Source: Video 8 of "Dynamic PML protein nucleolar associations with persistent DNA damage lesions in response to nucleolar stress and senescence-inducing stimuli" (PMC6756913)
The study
The authors treat human non-cancerous cells, mainly RPE-1 hTERT (telomerase-immortalised retinal pigment epithelium), with doxorubicin, a topoisomerase II inhibitor that damages DNA and inhibits ribosomal RNA transcription. They follow where PML, the structural component of PML nuclear bodies, lies relative to the nucleolus.

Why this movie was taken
By its number it belongs to the live imaging of RPE-1 hTERT cells stably expressing EGFP-PML IV (green) in 0.75 µM doxorubicin, captured in sessions of 2–24, 24–48 and 48–72 h after drug addition; which session is not stated. The file is a small crop with two panels, apparently a green and red merge (left) and red alone (right). The red label is not given for this video; it is probably RFP-B23 (nucleophosmin, a nucleolar marker), used in the paper's two-colour line. That line is described for filming after drug removal, so the exact cell line and treatment phase are unsure. 100 frames; frame interval and scale not given.

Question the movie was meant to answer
Does the PML signal at a nucleolus change in shape or position over time, and if so how?

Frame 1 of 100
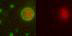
PML has enclosed a rounded body of nucleolar material in this nucleus: EGFP-PML IV forms a nearly closed shell around a core filled with the second label, probably RFP-B23 (nucleophosmin). Several compact PML spots lie nearby, most likely ordinary PML nuclear bodies, so only part of the cell's PML is committed to the shell.

Normally, RNA polymerase I transcribes ribosomal DNA inside the nucleolus, and nucleophosmin concentrates in its outer granular component, where ribosomal subunits are assembled. PML, held together by self-association and SUMO-dependent interactions, usually forms separate nuclear bodies and stays off the nucleolus. Doxorubicin traps topoisomerase II on DNA, causing breaks, and blocks rRNA synthesis. In other work, such inhibition makes the nucleolus segregate and round up, with damaged rDNA moving into caps at its edge, and PML can then gather on that surface.

Two known forms could look like this. Under lasting inhibition PML can wrap a whole nucleolus as a balloon; when RNA polymerase I resumes, PML can instead hold a separate nucleolus-derived body beside the reactivated nucleolus [PMC11466457]. No second nucleolar body is visible in this small crop, so the form, and therefore the stage of the response, cannot be settled. A bowl seen end-on could also look like a ring. The movie will test whether this association is stable, or whether PML opens, reshapes or leaves the nucleolar material.

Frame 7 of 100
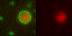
PML holds its shell around the nucleolar core throughout this interval: the ring stays closed and about the same diameter, and the core signal, probably nucleophosmin, stays inside. Early on, the shell shifts relative to the nearby PML spots and its core goes with it, so the two behave as one physically coupled body. The shift then largely stops, which fits nuclear rotation or local chromatin movement better than directed transport.

PML is slightly brighter at one pole of the shell in several frames, but this varies at the limit of resolution and is not yet evidence of a bud or opening. The separate PML spots change position and brightness, probably by drifting through focus, and none visibly fuses with the shell.

PML may still be exchanging with the nucleoplasm while the shell keeps its form, as it does at ordinary PML bodies in other work. The persistent ring makes a bowl somewhat less likely, though an unturned bowl would look the same.

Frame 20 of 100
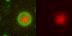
PML keeps the nucleolar core fully enclosed: the shell stays closed, with no opening, bud or loss of the inner signal, probably nucleophosmin. By the end of the interval the ring looks slightly wider and rounder, but the change is close to the resolution limit, so swelling or a small focus shift could both explain it. The core's apparent offset late on is mostly blocky colour compression, and so is not evidence that it is leaving.

The neighbouring PML bodies drift gradually away from the shell, mostly in one shared direction, and several reach the edge of the crop or fade. Two of them also move apart, so rigid movement of the nucleus in the image plane cannot account for everything; local chromatin motion or tilt probably contributes. None merges with the shell, so there is no sign that it grows by capturing whole bodies. Its persistence favours a stable, self-associated PML coat, probably around nucleolar material that remains transcriptionally silent, although this movie does not measure transcription.

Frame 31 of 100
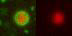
PML continues to enclose the nucleolar core as one closed unit, and both partners of the assembly are growing brighter. The rim signal rises by about an eighth and the integrated core signal, probably nucleophosmin, by about a fifth, while the slight widening noted earlier continues by only a few per cent. PML could be accumulating in the coat and nucleophosmin in the core, but the nucleoplasm and several PML bodies brighten too, so rising reporter levels or better focus may account for it. No core material is visibly lost. Late in the interval the shell shifts a short way, and the core moves with it by about the same amount, which supports physical confinement or attachment rather than chance overlap.

The separate PML bodies are more mobile than the shell. Some reappear near it, including one beside its lower margin by the end, so the earlier outward drift was not a lasting dispersal. Two bodies far from the shell come close together and then give way to one brighter spot that soon dims; overlap or focus change explains this as well as fusion does. None visibly joins the shell, which could still exchange soluble PML unseen.

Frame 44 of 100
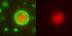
PML still holds the nucleolar core in a closed shell, and the coat goes on brightening steadily rather than only at the end. Its background-corrected signal rises by about a fifth to a quarter while the diameter stays the same, so PML would be thickening or densifying the coat rather than enlarging it. The core label, probably nucleophosmin, rises by about a tenth. PML recruitment is a possible cause, but the nucleoplasm and neighbouring bodies brighten as well, so a general rise in EGFP-PML IV or a change of focus could contribute. Shell and core make only small shifts together, and the core does not visibly shrink or escape.

The surrounding PML bodies rearrange more. If their identities are followed correctly, one below the shell shifts sideways early on, while a larger, diffuse one on the opposite flank moves upward. Early on, these motions are roughly compatible with part of the nucleus turning around the shell, but later back-and-forth movement suggests local chromatin motion or tilt as well. The lower body comes close to the shell, then sits farther away without visibly joining it. Proximity alone did not cause fusion in this encounter, perhaps because each assembly is anchored by its own PML–SUMO interactions and surrounding chromatin.

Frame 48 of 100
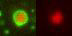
A separate PML body may now be docking onto the shell, the first candidate for such contact in this movie. The body beneath the shell stays distinct while its neighbour drifts away, and edges slightly closer to the shell just before the last frame. It then disappears as the shell's lower pole becomes markedly brighter and bulges a little. The shell gains about as much signal in that step as the lost body contained, which fits PML joining through the self-association and SUMO-dependent contacts the two assemblies probably share. The shell gained a similar amount one frame earlier, however, while the body was still separate, so the match is not proof. The body could instead lie above or below the rim, or have left focus while the rim's PML rearranged. A bright pole that persists and spreads around the rim would favour fusion, whereas the body's reappearance would favour transient contact or overlap.

The shell otherwise stays closed, and its core, probably nucleophosmin, shifts slightly with it.

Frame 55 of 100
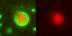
PML keeps the nucleolar core almost enclosed, but by frame 55 the coat has thinned on its upper-left side. That part of the rim falls to about two thirds of the brightness of the opposite side, having been only slightly weak before. Uneven PML retention around the surface would look like this, though tilt could add to it.

The bright lower pole from the candidate docking does not fade back: it stays the brightest part of the rim throughout, blurring a little in the middle of the interval. The shell also keeps the signal it had gained. Both modestly favour fusion or local PML accumulation over a passing overlap. A body does appear farther below the shell around frames 51 and 52; it could be the original one or another coming into view, so fusion remains unproven.

In the last step, shell and core, probably nucleophosmin, shift together, and most neighbouring PML bodies move the same way. That points to movement of the whole nucleus, or of the field, rather than transport of the shell. The unchanged diameter gives no sign of growth.

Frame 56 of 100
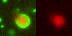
PML is opening on one side of the shell: the upper-left rim, already thin in the previous frame, now has a visible gap in the coat. Faint core-label signal, probably nucleophosmin, reaches past it. Because the same sector is weak in two successive frames, while PML brightens along the top and the opposite side, local thinning explains this better than leftover compressed colour or a general loss of focus. Most of the core stays inside and the overall diameter is unchanged, so this is an early opening rather than release.

The nucleus, or the whole field, keeps moving and carries shell and core together for a second step. Most nearby PML bodies shift the same general way, but those on the left flank move further down than the one at upper right, and the diffuse lower body moves furthest sideways. If these identities are right, a small nuclear rotation is probably added to the drift, with no need for directed transport of the shell.

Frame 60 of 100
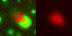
PML no longer encloses the nucleolar core: its shell has opened on the upper-left side and become a thick, bright cup on the opposite side. The upper-left rim is progressively lost from frames 57 to 58, and the gap then widens more slowly. The core label, probably nucleophosmin, stretches through the gap; roughly two thirds of it still overlaps PML at frame 57 but only about two fifths at frame 60, while its other end stays in the cup. This is partial separation, not full release.

PML has probably retracted across the core, held together by its self-association, which would crowd it onto less surface and explain the brightening. The cup's total signal nevertheless appears to fall as it brightens, by roughly a quarter, so some PML may also be leaving for the nucleoplasm or other focal planes; the brightest parts reach the display limit, so this loss is approximate. Alternatively, an existing bowl has turned from end-on to side view. Neighbouring PML bodies show no matching large rotation, so any turning would be local.

The opening continues the thinning already seen on this side, and its persistence and direction over four frames make a real rearrangement or turn more likely.

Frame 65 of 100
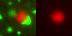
PML continues to withdraw from the nucleolar core, and its thick cup becomes a smaller cap with two short arms on one side of it. The change is gradual through frames 61 to 64, with the clearest narrowing at frame 65. The core label, probably nucleophosmin, changes from a body stretched into the cup to a compact, rounder one lying mostly outside PML, with its total signal nearly unchanged. Overlap persists along the cap's inner face, so the two have not separated.

The rounding suggests that the core is relaxing after confinement, as a cohesive, liquid-like nucleophosmin phase could. PML is not simply packing into less space: the cap's area halves and its in-focus signal falls by about a third, so contraction by self-association is probably accompanied by loss of PML from this structure. PML could be dissolving into the nucleoplasm or moving out of the focal plane. The cup's shrinkage and the core's reshaping together favour real rearrangement over rigid turning, though tilt could contribute.

A diffuse PML body beside the exposed core, faint there since the shell opened, becomes distinct by frame 65. Other PML bodies sharpen in that frame too, so this may be refocusing rather than new PML recruitment.

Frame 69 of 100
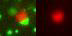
PML continues to shrink into a smaller cap while staying attached to the nucleolar core. The cap keeps its two arms through frame 66, then draws in gradually. By frame 69 the arm along the core's flank is clearly shorter, leaving a dense wedge. Area and total PML signal both fall by about a fifth, so the cap is probably still losing PML as well as contracting. The core, probably nucleophosmin, stays round and almost stationary, so it seems to have finished relaxing while PML is still being rearranged.

The cap also shifts around the core toward its lower side, by about 20 degrees. Neighbouring PML bodies move in differing directions, so simple nuclear rotation does not explain this. Unequal retraction of the two arms, with PML self-association pulling material into a cohesive mass, probably does, although local tilt remains possible. Persistent overlap at the contact face suggests a remaining anchor, perhaps on damaged rDNA at the nucleolar edge, which is not labelled here.

The diffuse PML body beside the exposed core persists without visibly coating it, so there is no sign of a new shell forming.

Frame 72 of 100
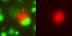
PML is still attached to one side of the nucleolar core, and its shrinkage has paused: the wedge and its short flank arm persist at the same size through frame 71. At frame 72 the cap looks rounder, its corners softened and its arm less distinct, but its outline also becomes broader rather than more compact. Several nearby PML bodies change in sharpness in the same frame, so focus or tilt explains the rounding at least as well as a cohesive PML mass relaxing toward a body.

The core, probably nucleophosmin, shifts slightly in the same direction as the cap and keeps overlapping its inner face. They still move as a coupled pair, so a contact probably remains.

The diffuse PML body beside the exposed core fades by frame 72 without forming a coat. Loss of focus is as likely as dispersal. Other PML bodies brighten or enter at the margins, with no visible transfer from the cap.

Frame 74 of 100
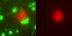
PML remains a cap on one side of the nucleolar core, but the cap becomes abruptly smaller at frame 74. It is still broad and smooth at frame 73; one frame later it is a sharp wedge with a short arm along the core's flank, about a third smaller and with about a quarter less total signal, and its overlap with the core is narrower. Several surrounding PML bodies blur at frame 73 and sharpen at 74, so the earlier rounding was probably a focus effect, and refocusing accounts for part of this step too. Loss of PML from the cap is also possible, since focus alone need not lower its summed signal.

The core, probably nucleophosmin, moves slightly with the cap and stays in contact, so some attachment probably persists. It also looks smaller and loses roughly a fifth of its signal in the same single step. Such a sudden fall in both labels points to a change of focal plane more than to two simultaneous losses.

A compact PML body appears beside the exposed core, near where the diffuse one faded. If it is the same body, it had left focus rather than dispersed. It does not visibly join the core.

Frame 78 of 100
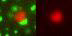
PML remains attached to one side of the nucleolar core, and its cap now holds the smaller size reached at frame 74. Its outline varies from frame to frame, narrowest around frame 76 and slightly broader by frame 78, but it does not recover its earlier area or signal. The reduction therefore outlasts a single blurred frame, although a lasting change of focal plane could contribute. The core, probably nucleophosmin, stays compact. Its peak becomes bright again by frame 78, but its total signal recovers only partly, so whether material was lost or simply moved out of the plane stays open.

Core and cap drift together by a similar small amount, and PML bodies to their left and below move roughly the same way, which fits shared nuclear movement with the contact intact. The PML body beside the exposed core instead moves slightly away and becomes diffuse, without coating it.

At the upper right, a cluster of PML spots resolves into one elongated body by frame 76 and stays single through frame 78. PML bodies may have coalesced there through self-association, but overlap or one spot leaving focus could look the same.

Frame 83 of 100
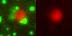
PML may be returning to the exposed side of the nucleolar core, the first sign of this since the shell opened. A faint PML patch on the core's left flank at frame 79 strengthens gradually, and by frame 83 it joins the diffuse body above it in a hazy arc beside the core, opposite the cap. PML could be gathering on newly uncovered nucleolar surface, or a diffuse assembly may be spreading against it. The arc is weaker and blurrier than the original shell, however, and it overlaps the core only slightly. The lower-right PML body sharpens over the same frames, so tilt or refocusing could also bring existing PML into view.

A compact PML spot resolves beside the diffuse body and brightens by frame 83, possibly a separate body. The cap stays attached at about the same size, and the core, probably nucleophosmin, remains compact, so neither detachment nor re-enclosure is shown. The upper-right PML body remains single and grows rounder, which modestly favours coalescence there.

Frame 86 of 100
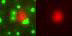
PML is probably not rebuilding a coat on the exposed side of the nucleolar core. The hazy arc resolves into two discrete PML spots at frame 84; the upper one blurs at frame 85, and both are distinct again at frame 86, side by side along the core's left flank with little overlap. The apparent return of PML in the last note is therefore better explained by separate bodies seen out of focus, although coalescence of a diffuse assembly into bodies remains possible. The compact spot above them also moves away from the pair by frame 86, so the three do not behave as one sheet.

PML in the cap stays attached at the core's lower right. Its tongue under the core shortens while a small arm persists on the right, so contact may be narrowing or sliding around the surface, within the variation seen before. The core, probably nucleophosmin, stays compact and shifts with the cap, so they remain coupled.

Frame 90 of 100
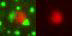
PML in the cap is pulling into a more compact wedge while keeping a narrow contact with the nucleolar core. Its tongue under the core and right-hand arm draw in by frame 88, and the cap then stays triangular through frame 90. The core, probably nucleophosmin, moves down with the cap but ends slightly farther from it sideways, so their overlap narrows without visible detachment. PML self-association probably favours this compact form, while a remaining nucleolar anchor resists release. Core elongation at frame 90 is too brief to show material spreading.

On the exposed flank, the two PML bodies stay separate through frame 88, are bridged by signal at frame 89, and look like one elongated, diffuse body at frame 90. Coalescence is possible, but earlier blurring there resolved back into spots, so defocus or overlap is as likely. The merged signal sits slightly away from the core, further weakening the idea of a new coat.

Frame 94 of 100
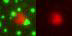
PML on the exposed flank settles into discrete bodies again, not a coat. The elongated, diffuse signal of frame 90 resolves at frame 91 into a larger, rounder body and a small, faint spot below it, and both persist through frame 94. Complete coalescence is therefore unlikely, though one body may have gained PML from the other, or focus may simply favour it now. The larger body lies against the core's upper-left edge with little overlap, so it could be touching the nucleolar surface, but it does not spread along it. A body farther left also sharpens steadily, which fits bodies moving into focus.

PML in the cap keeps its wedge form and narrow contact through frame 93. At frame 94 it looks slightly smaller and less regular and lies a little farther sideways, while the core, probably nucleophosmin, sits slightly lower. Their coupling may be loosening or the cap sliding around the core, but they have not separated. The core stays compact.

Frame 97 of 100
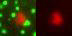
PML in the cap keeps its grip on one edge of the nucleolar core. The cap regains a clear triangular outline at frames 95 and 96 and still has a short tongue under the core at frame 97, so the possible loosening at frame 94 was probably fluctuation or focus. The core, probably nucleophosmin, becomes slightly taller and tapers away from the cap from frame 96. A weak pull or deformation could do this, but the change is small and tilt could mimic it.

The PML body on the exposed flank swells against the core at frame 95, becomes irregular, then ends compact and slightly separated. Its contact was therefore transient, or only overlap, with no coating. The faint spot below it persists.

A body at the upper-left margin resolves into a small ring at frame 97, without detectable core label inside. In other work, ordinary PML bodies are hollow shells, so a PML ring need not enclose nucleolar material.

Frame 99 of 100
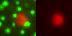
PML ends the movie still capping one edge of the nucleolar core, with neither release nor re-enclosure. The cap stays triangular at frame 98 and looks rounder at frame 99, within its earlier fluctuation. The core, probably nucleophosmin, shifts slightly toward the cap and keeps its overlap, so some anchorage probably survives. Its taper fades to a compact outline in its own channel at frame 99, so the pull suggested in the last note is not supported.

PML bodies left of the core move toward it, while the one at upper right moves down and slightly inward. Neither drift nor in-plane rotation alone explains this; nuclear tilt or deformation, plus local chromatin motion, probably contributes. The faint spot brightens as it nears the exposed flank, perhaps coming into focus, and the larger body touches or overlaps the core's edge without spreading. The small PML ring fills in at frame 98, so it was brief or focus-dependent.

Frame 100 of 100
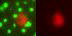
PML remains as a cap on one edge of the nucleolar core in the final frame, so the movie ends with the two partly separated but still in contact. The cap shifts slightly away from the core and again shows a short tongue beneath it; it is now about as small as at any time in the movie. The core, probably nucleophosmin, becomes taller and tapers again; this shape comes and goes, so tilt or focus explains it as well as pulling does.

PML bodies left of the core move inward and down, while the upper-right body reverses its last movement and rises. A small nuclear rotation plus drift fits these roughly, but the cap does not rise with that body, so local motion or tilt must contribute. The PML body on the exposed flank still does not spread over the core.

Overall, PML changed from a stable, brightening shell through an opening cup to a small cap, probably by retracting through self-association and by losing much of its PML, while one nucleolar contact survived. In the focal plane the cap now holds only about a fifth of the PML signal of the shell just before opening. This sequence does not show whether rRNA synthesis resumed or damaged rDNA holds the contact.

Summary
In doxorubicin-treated cells, blocked rRNA synthesis is known from other work to make nucleoli segregate and round up, and PML can then coat them through self-association and SUMO-dependent contacts. Here EGFP-PML IV enclosed a compact core, probably nucleophosmin, in a near-closed shell from frame 1 to about frame 54. Shell and core moved together. The diameter grew by less than a tenth, while rim and core signals rose almost twofold; the nucleoplasm brightened too, so general reporter accumulation or imaging conditions may contribute. One pole brightened at frame 48, as a separate PML body disappeared beside it, and stayed brightest until opening; fusion is plausible but not proven.

The shell thinned on one side at frame 55, gapped at 56 and opened over frames 57–60 into a thick cup, with the core stretching through the gap. By frame 65 the core had rounded up mostly outside PML, with little change in its signal. PML became a cap that kept shrinking: its in-focus signal fell to about two fifths of the shell's by frame 69 and about a fifth by frame 100. Part of this is an abrupt step at frame 74 that probably includes refocusing. The cap never left the core, and nearby PML bodies did not coat the exposed surface. Time is given only in frames because the interval is unknown.

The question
Yes, PML at the nucleolar core changes shape and position. It goes from a lasting shell (frames 1–54), through an opening cup (55–60), to a shrinking cap on one edge (65–100). The movie answers this clearly for the sequence of forms, and partly for how it happens. Gradual opening, core reshaping and falling PML signal together favour retraction with loss of PML. A bowl turning from end-on to side view cannot be fully excluded in a single optical view, but it would not by itself explain the lost signal. The paper's Video 6 shows a similar sequence in another structure: a shell opens onto a larger nucleolus beside it, its core label drains into that nucleolus, and PML shrinks to a cap. So the sequence is not unique, though its frequency is unknown. Full detachment is not shown here.

The uncertain treatment phase matters for meaning. In other work, balloons wrap whole nucleoli during lasting RNA polymerase I inhibition, whereas PML nucleolus-derived structures sit beside reactivated nucleoli [PMC11466457]. No second nucleolar body is visible in this crop, so continuing stress and recovery both remain possible.

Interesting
First, PML opens on one flank and keeps contact on the opposite one, near the pole that brightened at frame 48. That contact could be a nucleolar anchor, perhaps damaged rDNA, which such PML structures are known to hold [PMC11466457]. I am moderately sure of the contact and unsure of the anchor. Label rDNA or UBF with DNA-damage markers during three-dimensional imaging.

Second, the core stays compact after losing its shell, suggesting that PML is not needed to hold it together. Confidence is moderate. Bleaching PML and nucleophosmin separately, before and after opening, would compare their exchange; acute PML degradation would test the need directly.

Third, most of the shell's PML signal disappears from the structure after opening, while the nucleoplasm and the discrete PML bodies grow brighter and somewhat more numerous. Opening might return PML to these pools, but both were already brightening before it, and focus and the small crop affect the count. Confidence is low. Photoconvert shell PML and track it through whole-nucleus volumes.

